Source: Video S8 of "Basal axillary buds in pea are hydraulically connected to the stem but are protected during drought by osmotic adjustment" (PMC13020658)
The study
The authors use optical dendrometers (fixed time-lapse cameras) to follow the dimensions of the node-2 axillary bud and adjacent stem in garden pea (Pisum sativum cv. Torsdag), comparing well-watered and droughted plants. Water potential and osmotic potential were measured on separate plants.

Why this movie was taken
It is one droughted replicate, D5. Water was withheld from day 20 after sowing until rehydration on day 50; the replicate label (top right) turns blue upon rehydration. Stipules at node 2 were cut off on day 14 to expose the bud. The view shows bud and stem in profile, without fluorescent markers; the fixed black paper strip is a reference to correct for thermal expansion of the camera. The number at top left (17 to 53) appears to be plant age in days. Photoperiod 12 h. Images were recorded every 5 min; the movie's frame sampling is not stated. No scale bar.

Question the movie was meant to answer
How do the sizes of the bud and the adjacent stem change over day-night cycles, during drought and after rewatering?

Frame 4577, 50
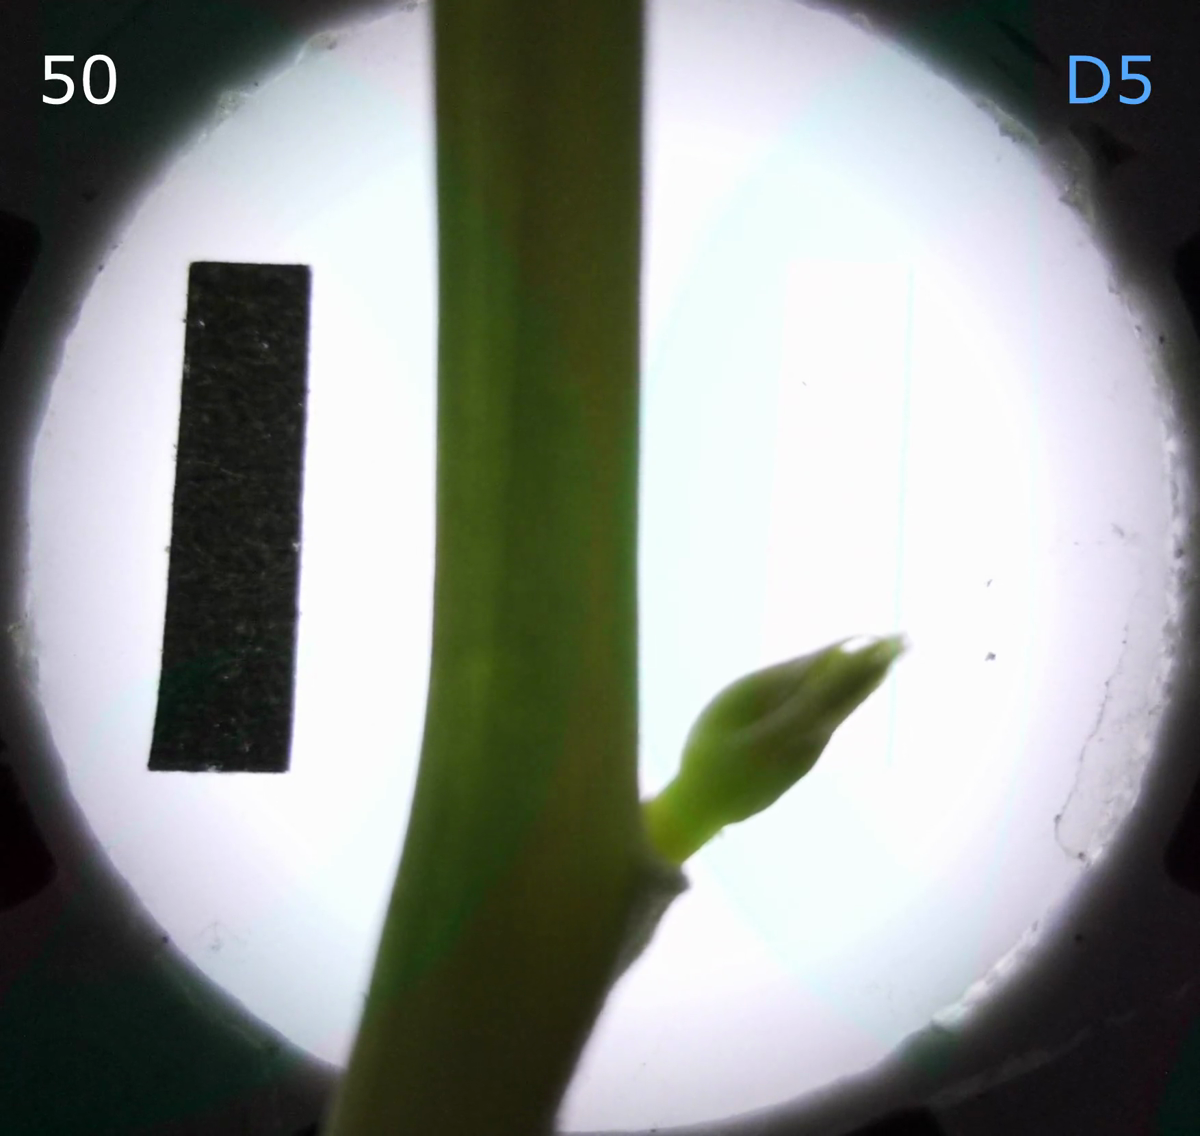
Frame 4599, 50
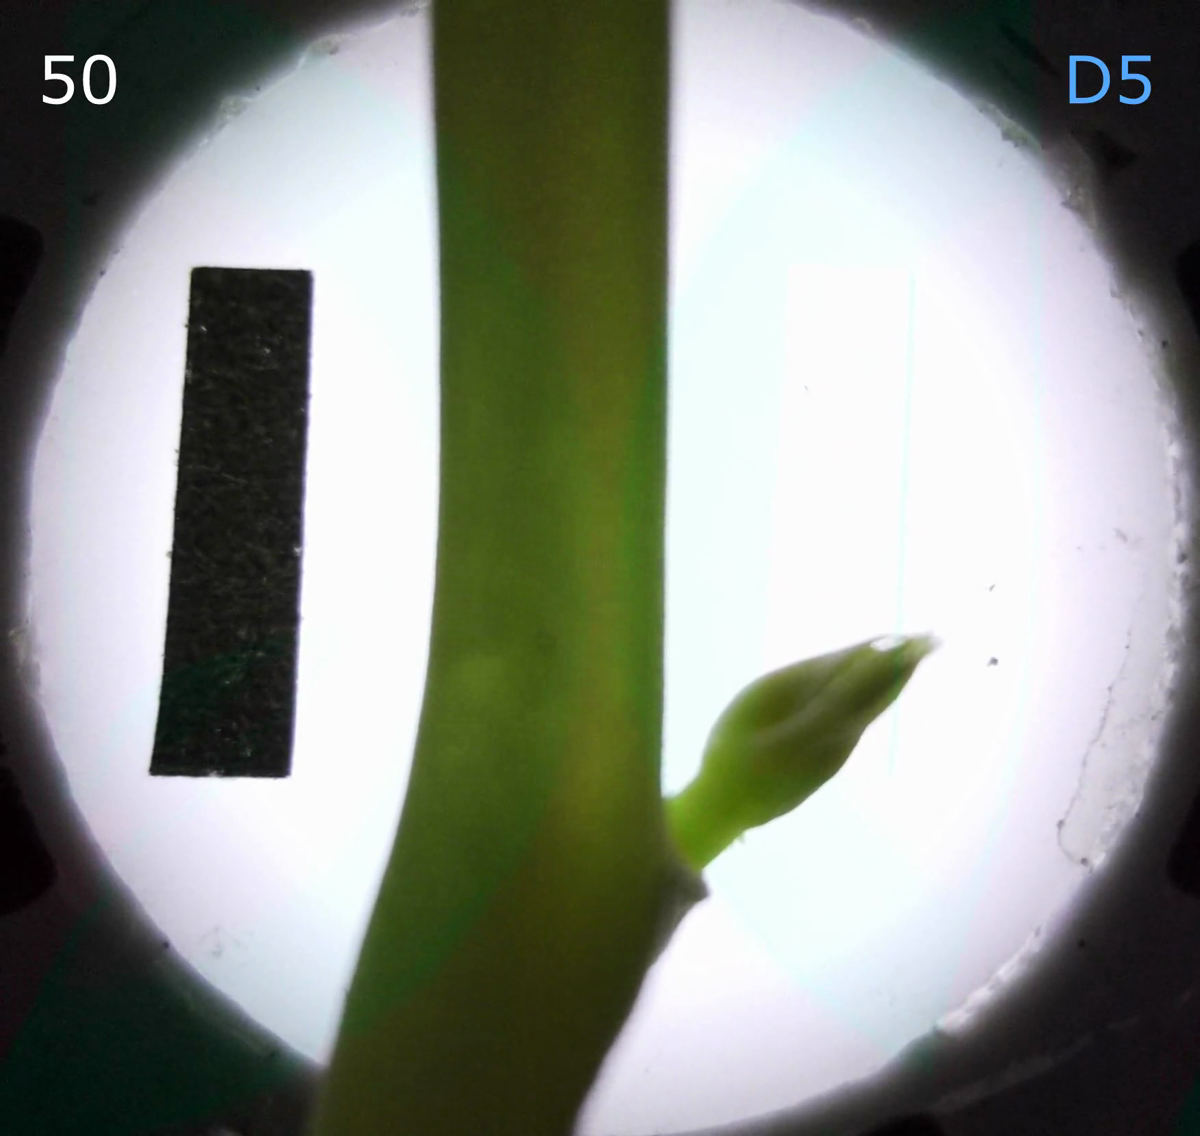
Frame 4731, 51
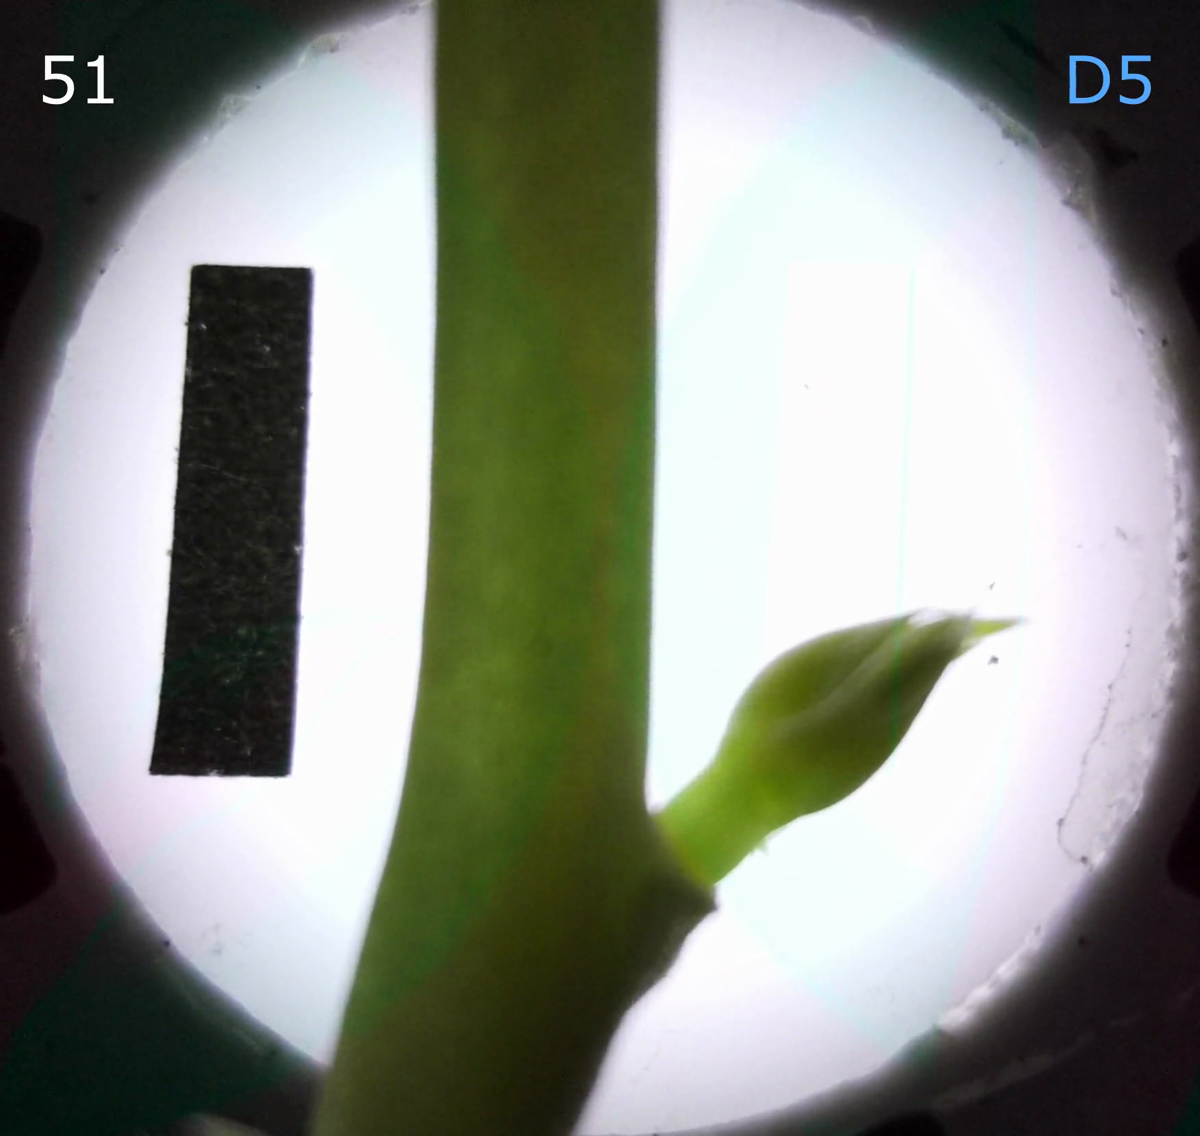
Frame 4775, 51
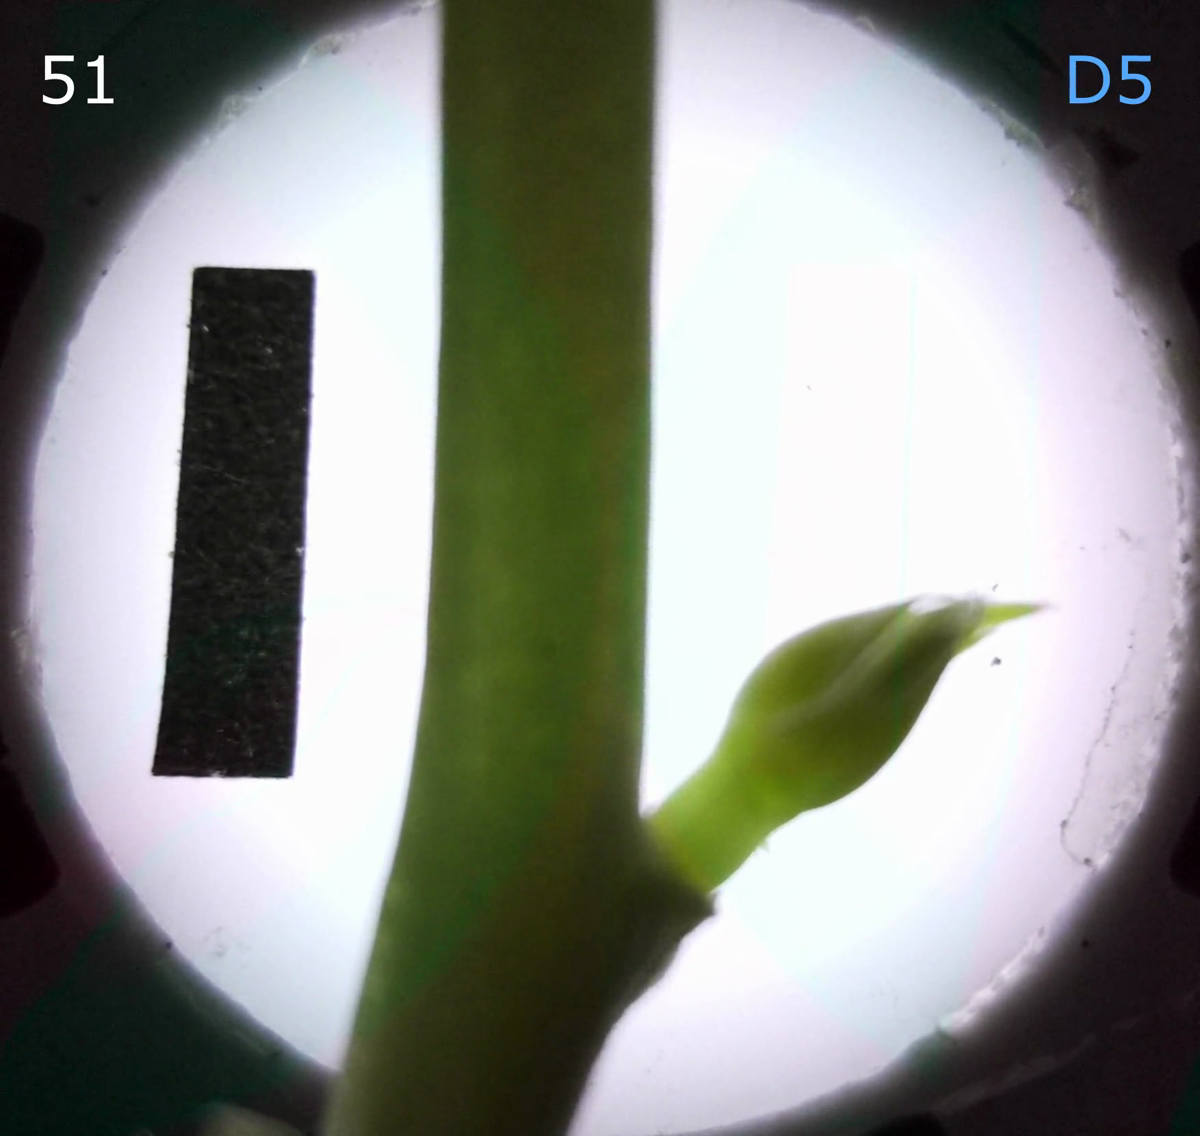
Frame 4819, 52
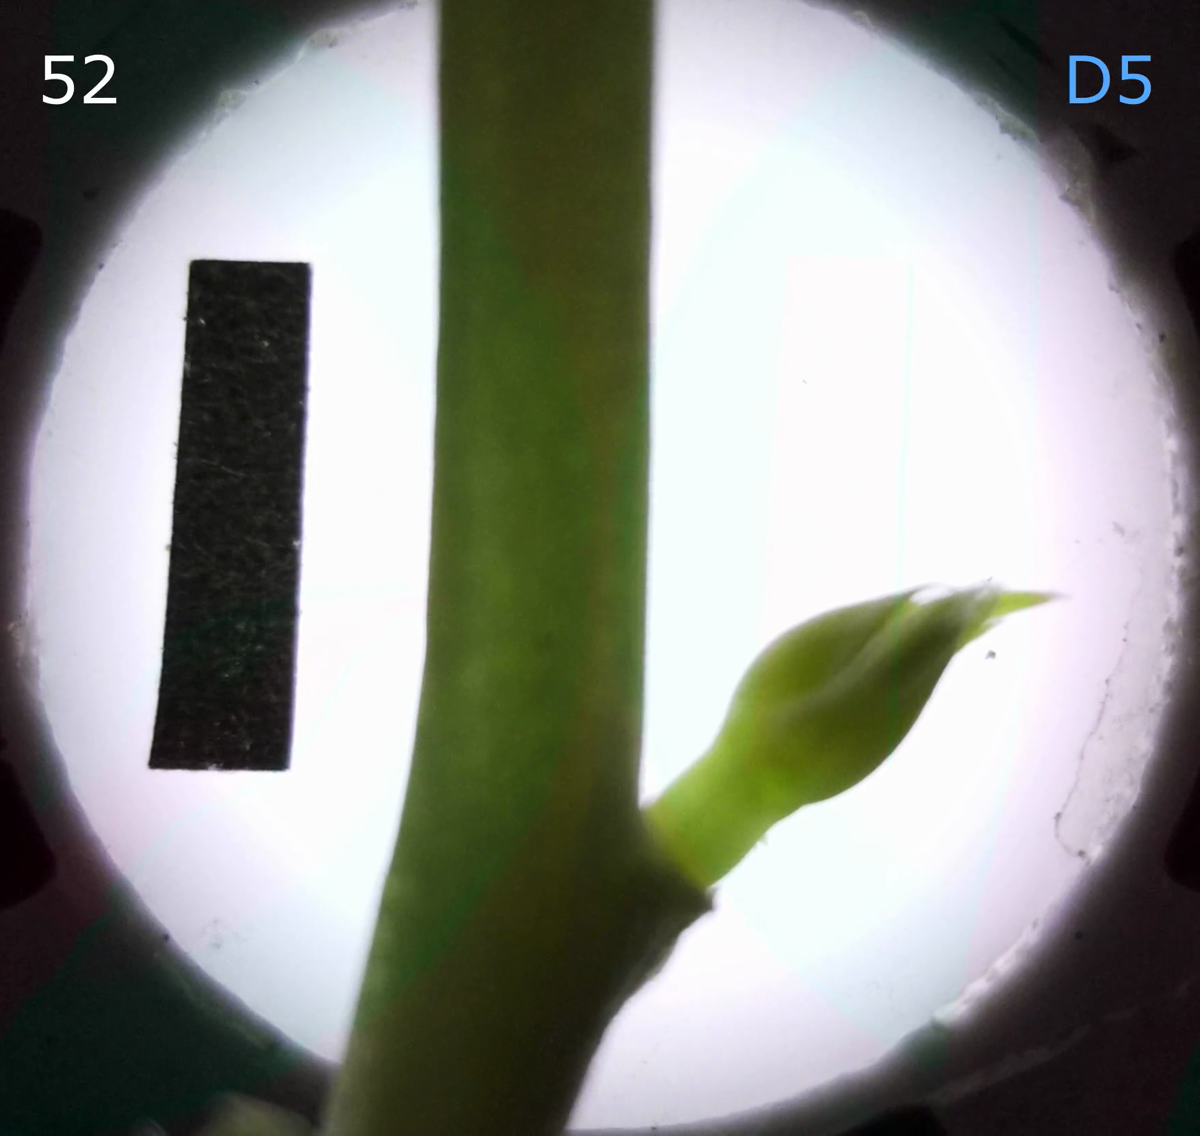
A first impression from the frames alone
The stem turns transiently translucent after rewatering, streak first. Seen: soon after rewatering (4599) a brighter lengthwise streak appears in the stem on the bud side. By 4647 most of the visible stem, including the node, transmits far more light than at any time since day 17. By 4731 much of this is lost. The kymograph shows it as a short bright band right after 4574. Earlier hydrated stems of similar width were darker, so width alone does not explain it. Established: liquid in intercellular air spaces reduces scattering. Inference: root pressure with stomata still closed may push water out of the xylem into cortical or pith air spaces, starting beside one vascular bundle. A temporarily waterlogged stem could affect gas exchange, apoplastic solutes and the bud's water supply. Stretching and thinning of the tissue is an alternative.

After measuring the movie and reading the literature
Some droughted pea stems turn translucent after rewatering
After thirty days without water, three of five pea stems filmed let clearly more light through for several hours after rewatering than at any earlier sampled time, then darkened again; water briefly filling air spaces in the stem could explain this but was not tested.

The cause was not tested: nothing in these movies shows liquid, root pressure or stomata. What is seen is optical.

When droughted pea D5 is rewatered at about dawn of day 50, its stem does more than swell. Over nine to eleven hours it becomes translucent. Green transmission at one height, between 69 and 78 in every kept frame since day 17, climbs to 120. The strip does not change and the bud shows only a small, non-reversing rise, so exposure and lighting are unlikely causes.

Stretching alone does not explain it. At the same width in earlier weeks the stem was far darker (76 against 118-120), and brightness peaks after width. The bud-side half brightens first; the far side follows up to about four hours later. Part of the gain fades late on day 50, about half remains overnight, and the rest falls with stem width at the next dawn.

Counting D5, the effect is clear in three of five droughted plants (D1, D4, D5), each above every earlier sampled value. D3 is barely above its earlier maximum at two of three heights, and D2 is within its earlier range, though both swelled. The one well-watered plant opened, W2, shows none, even when beaded with droplets. Details vary: the bud-side start is seen only in D5, the dawn step in D5 and D1 but not clearly in D4, and a lasting gain in D5 and D1, while D3 and D4 end darker. Brightening does not rank with shrinkage.

The favoured reading is that liquid temporarily occupies space that usually holds gas. The main rival is that a collapsed stem regains its shape: D1's dark core and D5's dark stripe do vanish on refilling. That should restore the original transmission, not exceed it, but the excess is only 1.2-1.3 times in D1 and D4, and the equal-width test was made in D5 alone. Sap leaking from injured cells would look the same. Root pressure is a candidate driver, induced by drought and rewatering in sorghum.

The source paper reports size overshoot and rapid water loss. Its analysis reduces the stem to a silhouette; Fig. 1 and the text read do not mention brightness. Figs 2-4 and the supplementary figures were judged from captions only. Nine literature searches found no equivalent, but cover only open titles and abstracts. The deciding test is microCT or frozen sections at peak brightness, with root pressure and stomatal conductance measured; gas-filled spaces then would refute flooding.

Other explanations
1. Recovery from collapse: the folded, shrunken core refills and cells regain turgor (30%). For: D1's dark core and D5's dark stripe vanish on refilling. Against: transmission should return to the hydrated value, not 1.2-1.5 times it, and should fall with width. Equal-width test available for D5 only, so it is less well excluded in D1 and D4.
2. Sap leaking from drought-injured cells into air spaces, then reabsorbed (10%). Same optics; not separable here.
3. Chlorophyll loss or tissue thinning: may explain the lasting brighter baseline of D5 and D1, not a reversible peak (under 3%). D3 and D4 ended darker than before watering, so there is no general lasting gain.
4. Exposure, lighting or focus (under 2% for D5, D1, D4): strip and bud do not follow. D3's strip changed brightness (30 to 19) with soil on it, so D3 is weak evidence.
5. Surface water (under 2%): no drops in D5 close-ups, and droplet-covered W2 did not brighten.

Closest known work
Nearest opened: PMC13020658 (source; same plants and event; size overshoot and loss reported). Left as new: the transient rise in light transmission.
PMC7886691 (opened by passages): root pressure in sorghum induced by drought then rewatering; a plausible driver. Differs: a grass, pressure measured in bagged darkened plants; no stem translucency in the passages read.
Abstract only: PMC11638109 (wheat roots do not refill xylem emboli after overnight rehydration; speaks against assuming refilling), PMC12824301 (bacterial water-soaking of leaves), PMC9467656 (optical dendrometers for transpiration), PMC11306578 (positive xylem pressure in bamboo).

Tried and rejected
A check returned nothing; repeated as a check. For the other movies, earlier values are every 12th kept frame, so a brief earlier peak could be missed. A 144-frame day fitted poorly; the strip's thermal cycle gave 137.5, moving the second fall from dusk to dawn. Blue as a scattering test: at the peak it fell in D1 and D4 but rose in D5, so undiagnostic. In a check some D4, D2 and W2 edge fits jumped (flat steps); ignored. An upward front: modest on D5's far side, about one kept frame in D4, not claimed as general. Extent scaling with shrinkage: rejected (ranking broken). Lasting gain as a general feature: rejected (D3 and D4 end darker).

